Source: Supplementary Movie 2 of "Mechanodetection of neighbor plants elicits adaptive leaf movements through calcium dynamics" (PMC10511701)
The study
The authors place an inert transparent tag next to the leaf tip of Arabidopsis rosettes, mimicking contact with a neighbour's leaf, and study how this gentle touch is sensed and signalled within the leaf. Touch of this kind was already known to be followed by upward leaf movement.

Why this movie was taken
To follow cytosolic calcium in a glr3.1 glr3.3 glr3.6 triple mutant, which lacks three glutamate-receptor-like proteins. The plant expresses the calcium sensor UBQ10pro::GCaMP3 (green, brighter when cytosolic calcium rises). It is a single-panel stereomicroscope view from above, recorded in the dark, of a whole leaf with its tip at the top and its petiole at the bottom; parts of other leaves are also in view. Frames were acquired at 1 per second and the movie plays at 40 x real time. In the paper's matching experiment, touch starts at 2 min and recording lasts 20 min. No clock or scale bar is visible in the two frames checked.

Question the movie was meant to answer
Does the calcium signal in this mutant's leaf change over time with leaf tip touch, and if so where and when?

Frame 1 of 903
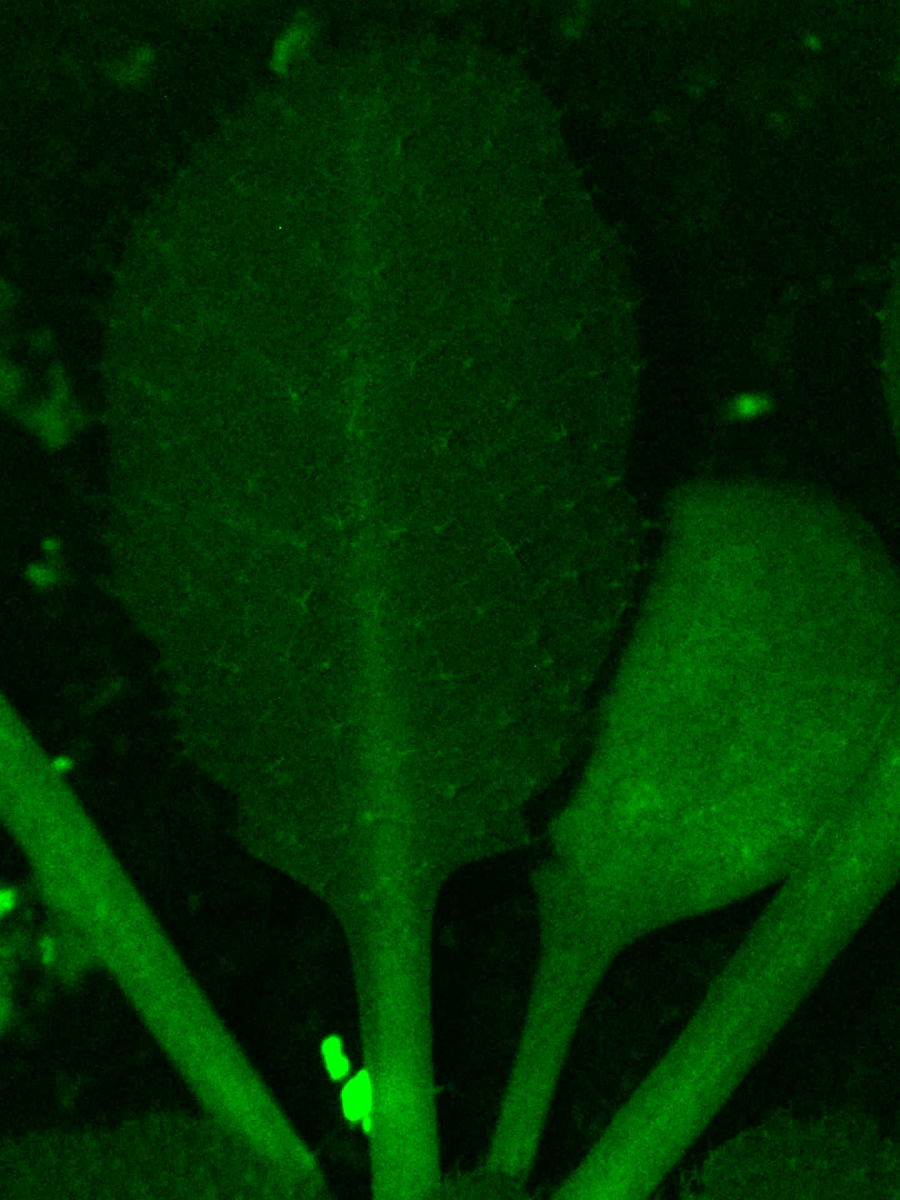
The plant is an Arabidopsis rosette whose central leaf has an intact blade, a midrib running to the tip, branched trichomes across the blade, and a petiole whose unequal growth on its lower side can raise the leaf. Plant cells normally keep cytosolic calcium near 100 nM by pumping it into the wall space, vacuole and ER, so opening channels gives a rapid rise that GCaMP3 reports as brighter fluorescence. In wounded leaves, GLR3 channels, notably GLR3.3 and GLR3.6 in vascular tissues, help carry calcium and electrical signals over long distances. This mutant lacks GLR3.1, GLR3.3 and GLR3.6, so the experiment asks whether gentle contact at the tip still raises calcium, and whether any rise spreads, without them.

The leaf appears to be at rest: the blade is uniformly dim, with no hotspot at the tip and no front along the midrib or side veins, and no tag is discernible there yet. The petiole, lower midrib and a neighbouring smooth leaf are brighter, but GCaMP3 has a single-wavelength readout, so this probably reflects tissue thickness, sensor level or autofluorescence rather than higher calcium. Only change over time within one tissue will be informative, and this frame provides the baseline.

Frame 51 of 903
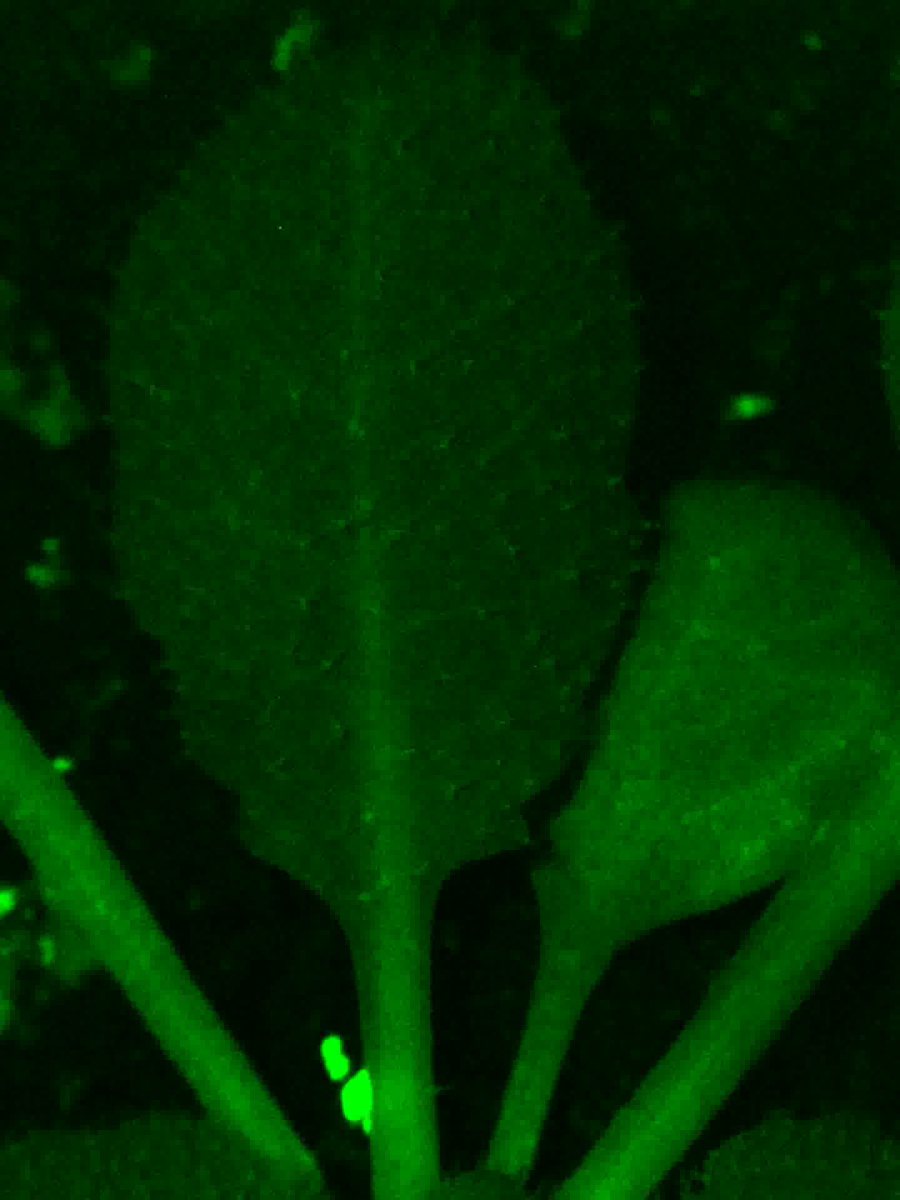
The touched-to-be leaf is still near its resting calcium level. Its blade, midrib and petiole show almost no rise in GCaMP3 signal and no front starting at the tip, and no tag is visible there. If the 903 frames span the 20-minute recording, this is only about a minute in, before the expected touch at 2 min, so the quiet leaf says nothing yet about loss of the GLRs. It only shows that no large spontaneous wave crosses this leaf in the first minute.

Other leaves do change. The smooth neighbour's signal fades slowly over its whole blade, by roughly 10-20% above background and most near its lower vein, while its vein-like lines become easier to see. A gradual decline without a moving front does not resemble a propagating signal. Its cells may be pumping calcium back out after handling or the onset of excitation light, but bleaching could also contribute. Two other untouched leaves beside the petiole base begin to brighten instead, so bleaching or lamp dimming cannot explain everything, and different leaves are adjusting calcium in different directions. Video smoothing removes fine grain, so small specks are not reliable calcium events.

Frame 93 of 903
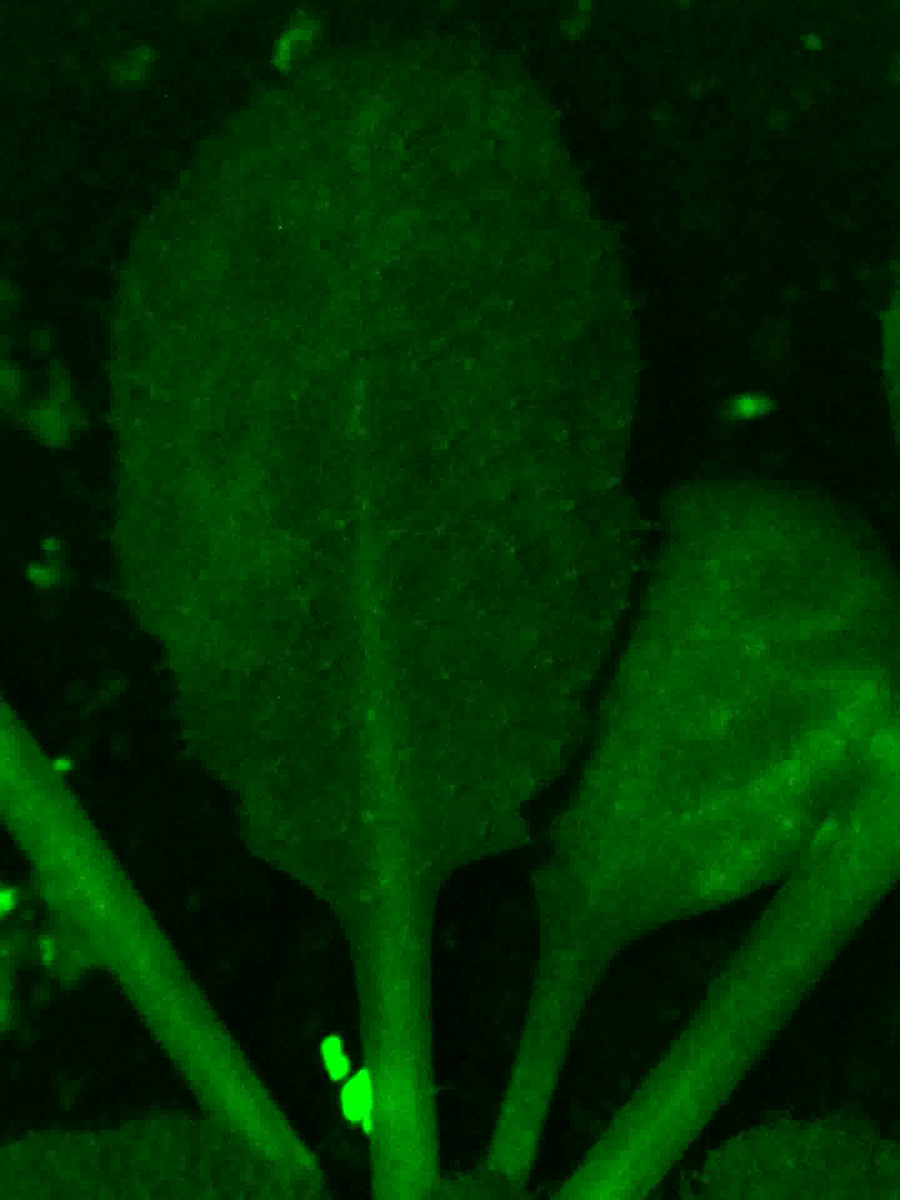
The plant raises cytosolic calcium in several leaves at once, before any touch. In the touched-to-be leaf, GCaMP3 signal first lifts in the half of the blade away from the smooth neighbour, between midrib and margin, then persists there as a broad patch about 40% above its level at the start of the interval, while the rest of the blade, including the tip region, gains less. The upper midrib blends into the brighter blade, and the petiole dims slightly. No sharp front travels from the tip or along veins, which suggests many blade cells admitting or releasing calcium locally rather than relaying a vascular signal.

Two untouched leaves beside the petiole base brighten on the same time course, and the smooth neighbour stops fading and develops brighter bands near its base. With no tag visible, this is not a touch response, and a cause shared by the rosette is likely. In other work, continuous blue light gives a transient calcium rise through phototropins that is largest in the third minute (PMC4915525), so the excitation light could be responsible here.

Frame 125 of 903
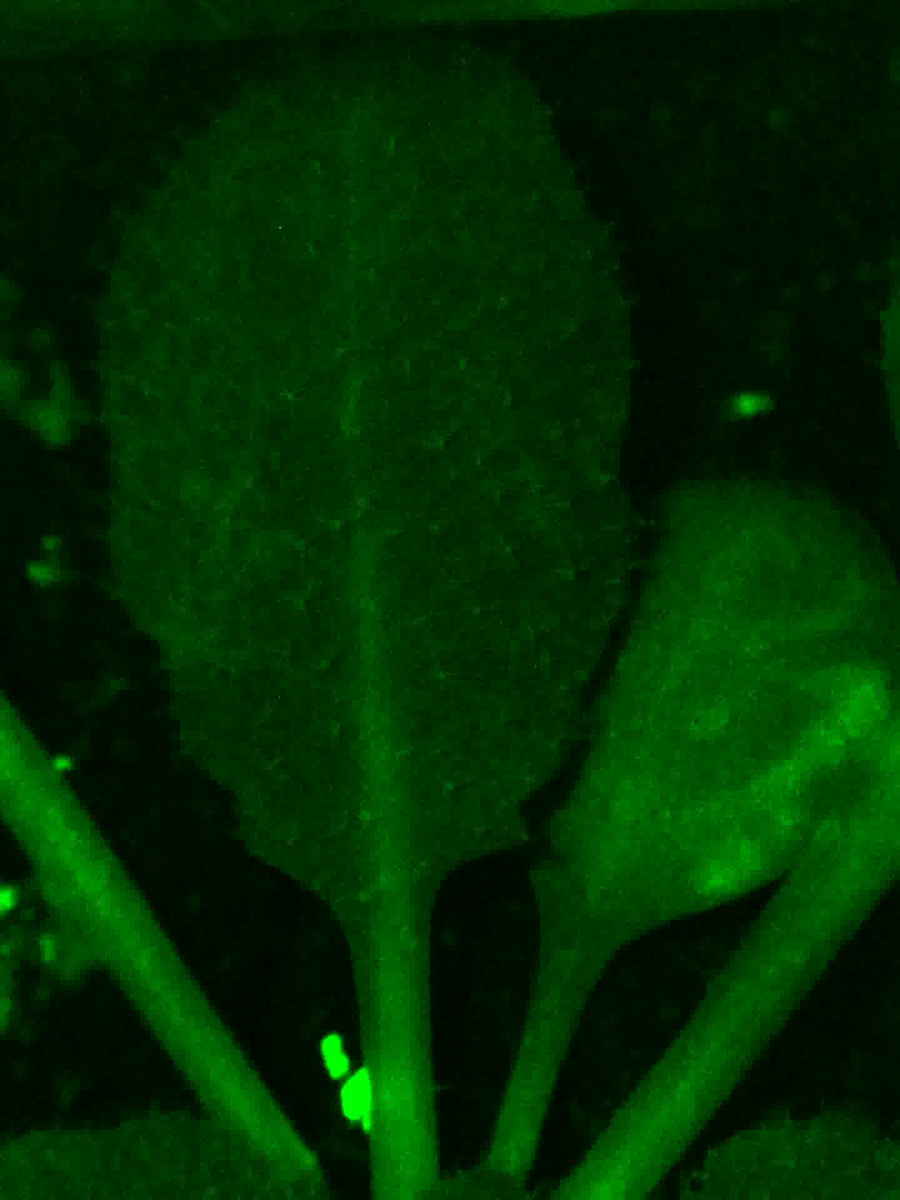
Contact begins: the tag arrives at the leaf tip early in this interval, and the blade swings slightly sideways while the petiole base stays put, so the tissue has received a mechanical push. If the frames span 20 minutes, this matches the expected 2-minute touch and gives about 40 seconds of response. The pre-touch calcium rise crests at about this moment and then subsides across the blade, including the patch between midrib and margin, as though its cells are pumping calcium back out. No GCaMP3 front leaves the tip or follows the midrib. Two untouched leaves beside the petiole base crest and begin to fade together with the touched leaf, so the decline is shared rather than caused by contact. The tag partly shades the extreme tip, so a weak local rise there could be missed.

The untouched smooth neighbour responds more strongly: its whole blade brightens by up to about a fifth, once around the tag's arrival and again about 25 seconds later, most visibly in patches near its base and lower margin, then dims. Its cells can therefore still raise calcium quickly without these GLRs. The first pulse may coincide with contact only by chance, or the plant may have been jostled. The quiet touched leaf fits a loss of touch-evoked signalling, but a slower response remains possible.

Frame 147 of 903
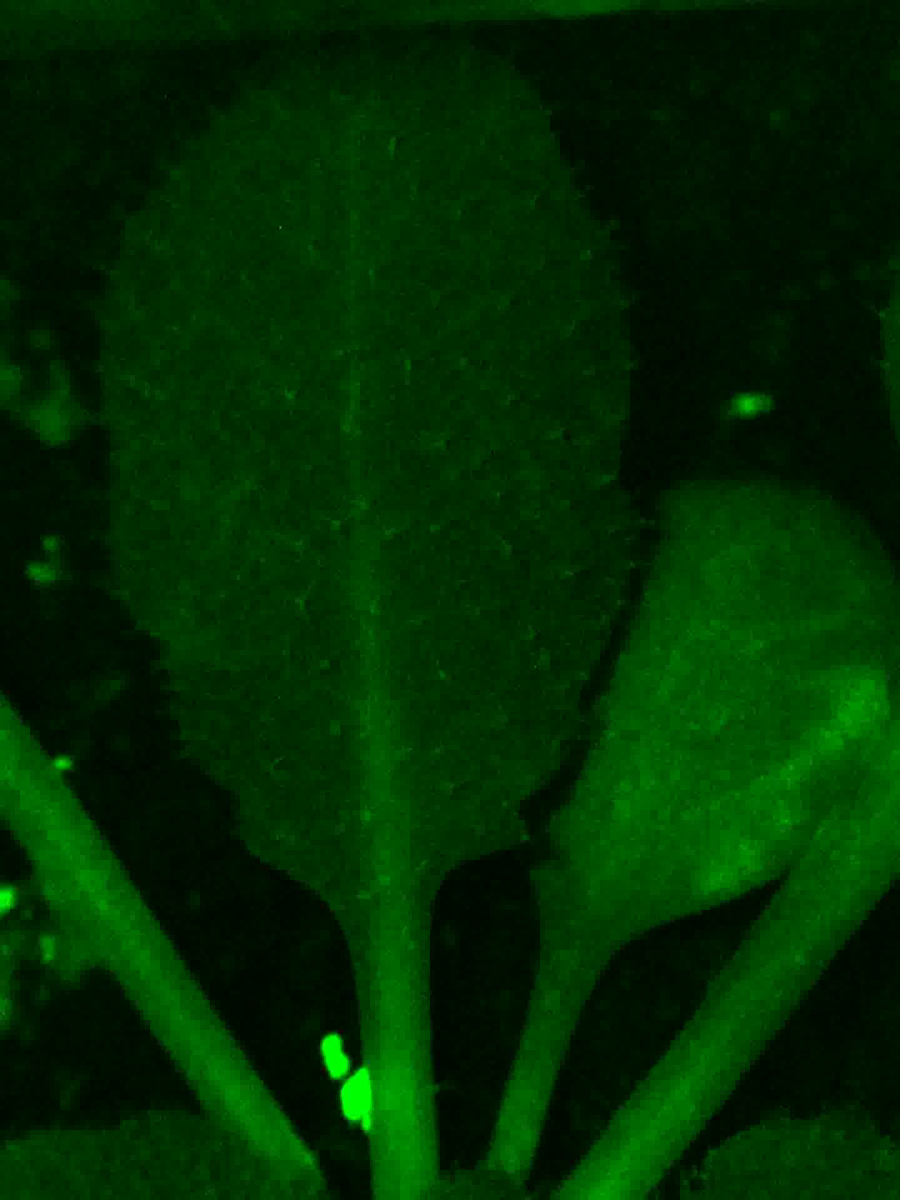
The touched leaf shows no visible response to contact, now roughly 70 seconds on if the recording spans 20 minutes. Its tip and petiole hold steady, while the blade and upper midrib keep dimming slightly and the patch that arose before touch sinks into the blade's background, so its cells are probably still clearing calcium. Two untouched leaves beside the petiole base dim in parallel, so this recovery is shared. A strong signal as fast as a wound signal, which in other work reaches another leaf within about 20 seconds (PMC12411437), would probably show by now, except beneath the tag. The touch signal could be far slower, though: in the paper's wild-type movie the bright zone beside the tag appears only about 8 minutes after contact. Silence at this point is therefore not yet evidence that the mutant fails to respond.

The untouched smooth neighbour's activity evens out. Its bright patches near the lower margin soften, and a compact mid-blade spot loses its bright centre, leaving a faint, wider arc. This could be a small local calcium wave spreading outward as the first cells recover, but the change is faint and unrelated to the tip contact.

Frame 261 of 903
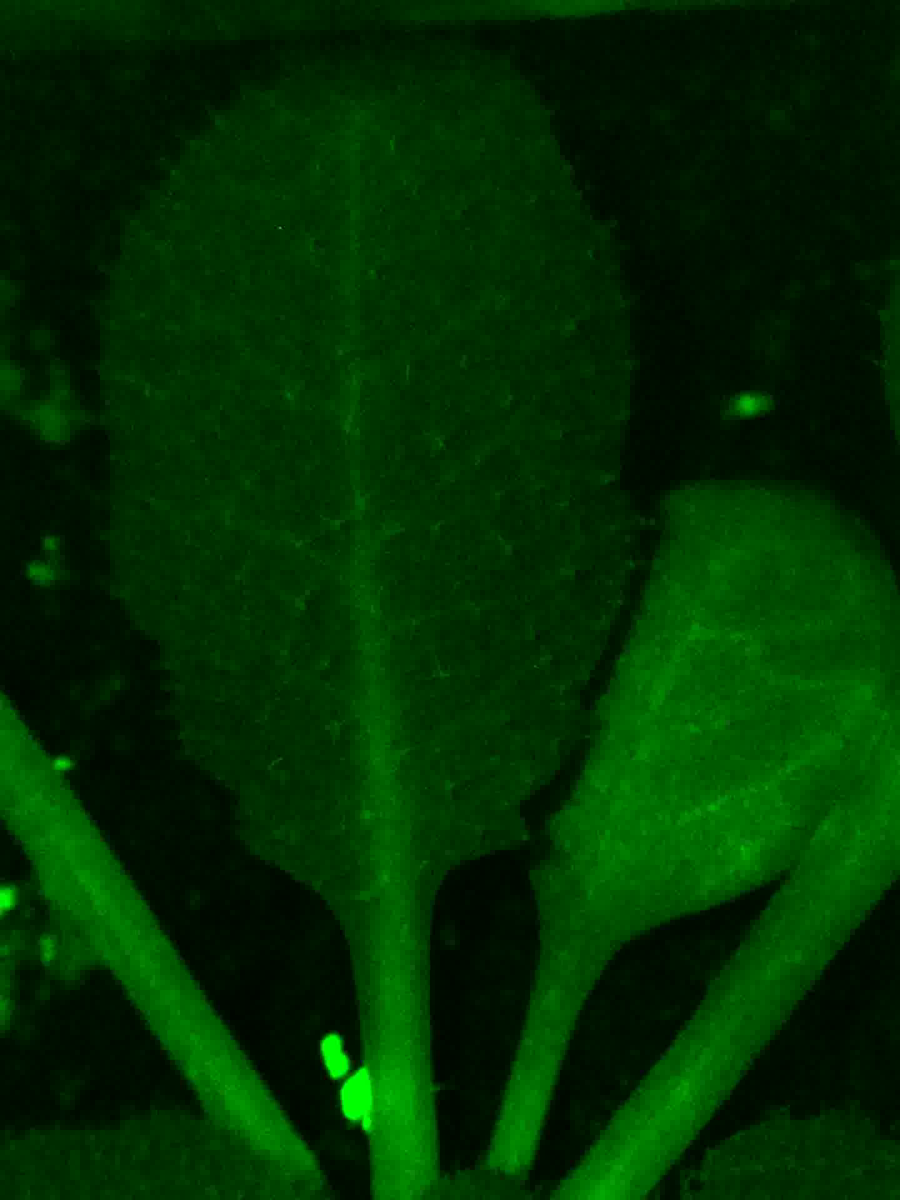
The touched leaf stops clearing calcium and begins a slow rise along its midrib and petiole, by nearly four minutes after contact if the recording spans 20 minutes. GCaMP3 signal in the upper midrib gains about a fifth and in the petiole about a tenth above background, while the blade gains a little less than the petiole and the pre-touch patch finishes fading early in the interval. The upper midrib and some side veins therefore stand out because tissue in or beside them is brightening, not because the blade dims. No sharp front or bright zone starts at the tip. Untouched petioles brighten over the same minutes, so the slow rise is not specific to contact.

The smooth neighbour also gains calcium overall while its activity reorganises: its bright marginal patch fades first, then the blade brightens and fine lines along its veins sharpen and persist. Vein-associated cells are probably gaining calcium more than the tissue between them, though thicker tissue or more sensor there could exaggerate the contrast. No front runs along these veins. The mid-blade arc does not keep expanding, which weakens my suggestion of a small spreading wave.

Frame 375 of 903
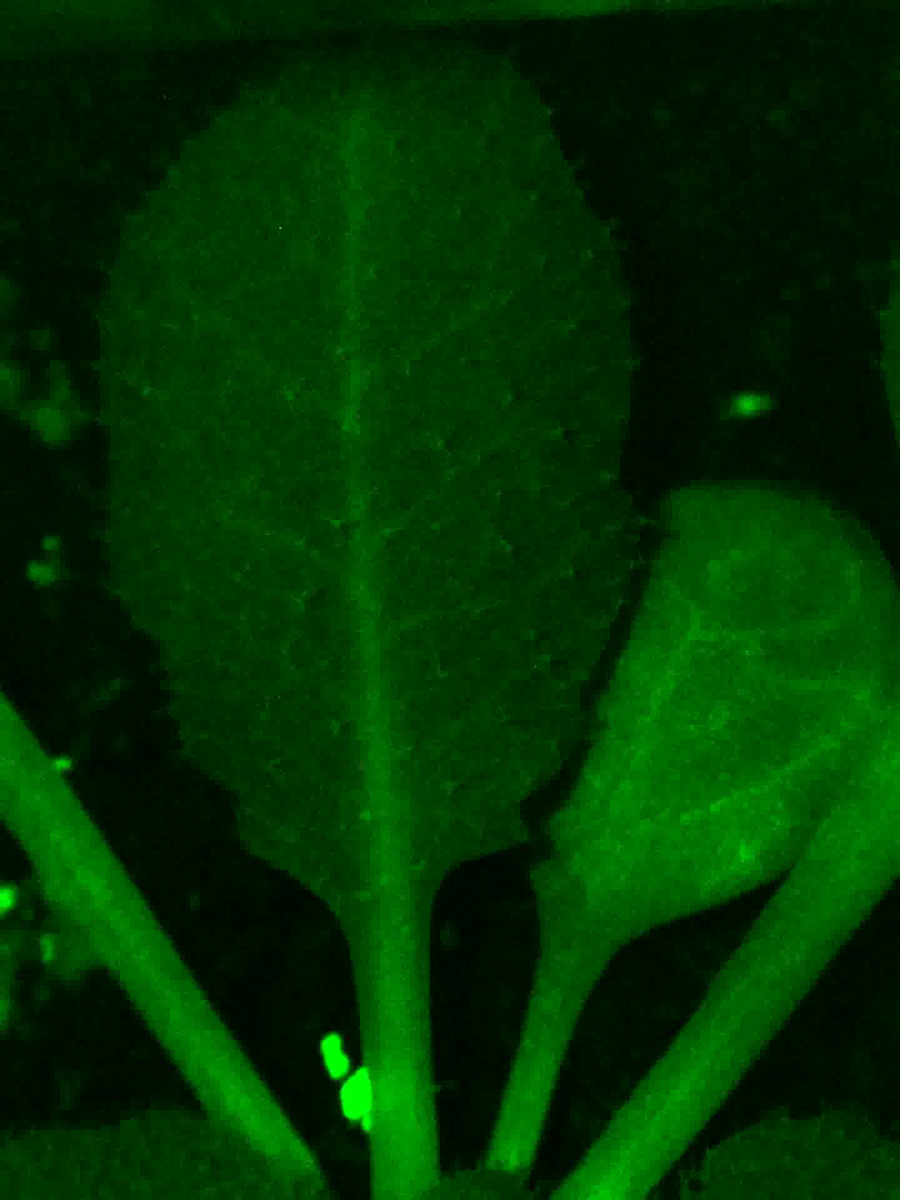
The touched leaf raises its calcium slowly but substantially, and the rise passes down the blade from tip to base. GCaMP3 signal climbs about a third in the midrib and a quarter in the blade above background. It reaches half its final gain first in the tip region, at about 6.5-7 minutes of recording, or about 4.5 minutes after contact, and at the blade base at about 8 minutes, if the recording spans 20 minutes. Both halves of the blade show this order. The upper midrib levels off while the lower midrib is still climbing, and the petiole has gained only about a tenth. The advance is broad, without a sharp front or a bright zone beside the tag, and far slower than a wound signal.

The cause is uncertain. The order fits a slow signal moving away from the tip, perhaps independent of these GLRs. But untouched leaves and petioles, and the smooth neighbour, brighten over the same minutes, which fits a shared cause such as continued excitation light acting on tissues of different age. In the paper's wild-type movie a diffuse rise shared with untouched tissue also follows contact, without this order. The neighbour's stationary lines and loops, probably its veins, also grow clearer.

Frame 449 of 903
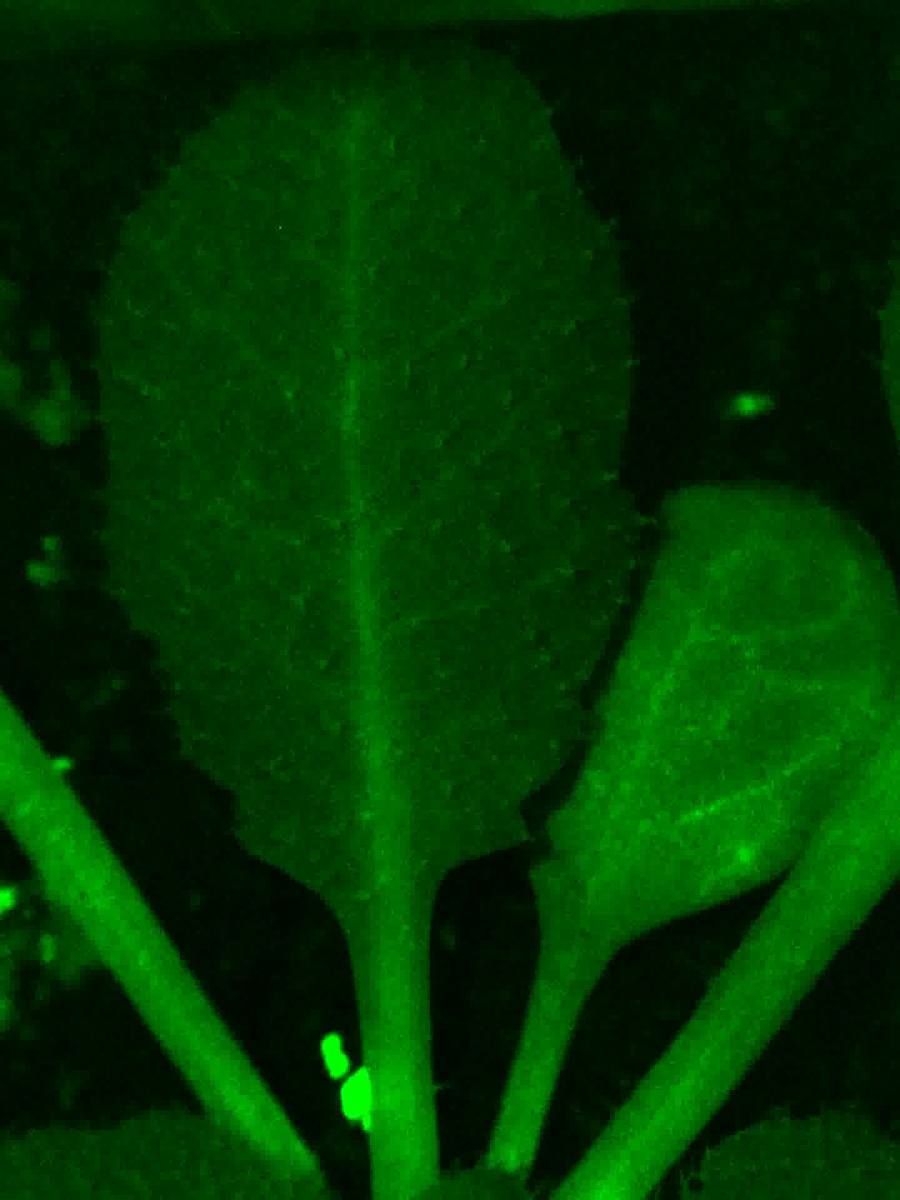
The slow calcium rise in the touched leaf completes in its upper half and carries on in its basal half, now about eight minutes after contact if the recording spans 20 minutes. GCaMP3 signal has levelled off in the upper blade and upper midrib, but it still gains about a tenth in the middle and lower midrib and in the basal blade, and slightly less in the petiole. This continues the tip-to-base order seen earlier. No bright zone appears beside the tag, so nothing marks the contact site as the source.

Untouched petioles on both sides of the touched leaf brighten along most of their visible length, that on the side away from the smooth neighbour mostly in the second half of the interval, while nearby debris stays steady. Their cells are therefore probably raising calcium too, perhaps spontaneously or under the excitation light. The smooth neighbour's lines also sharpen, especially one toward its lower margin, which fits calcium staying higher beside veins.

These rises suggest that slow calcium activity does not require the three GLRs. They also make it hard to assign the touched leaf's own rise to the tip contact.

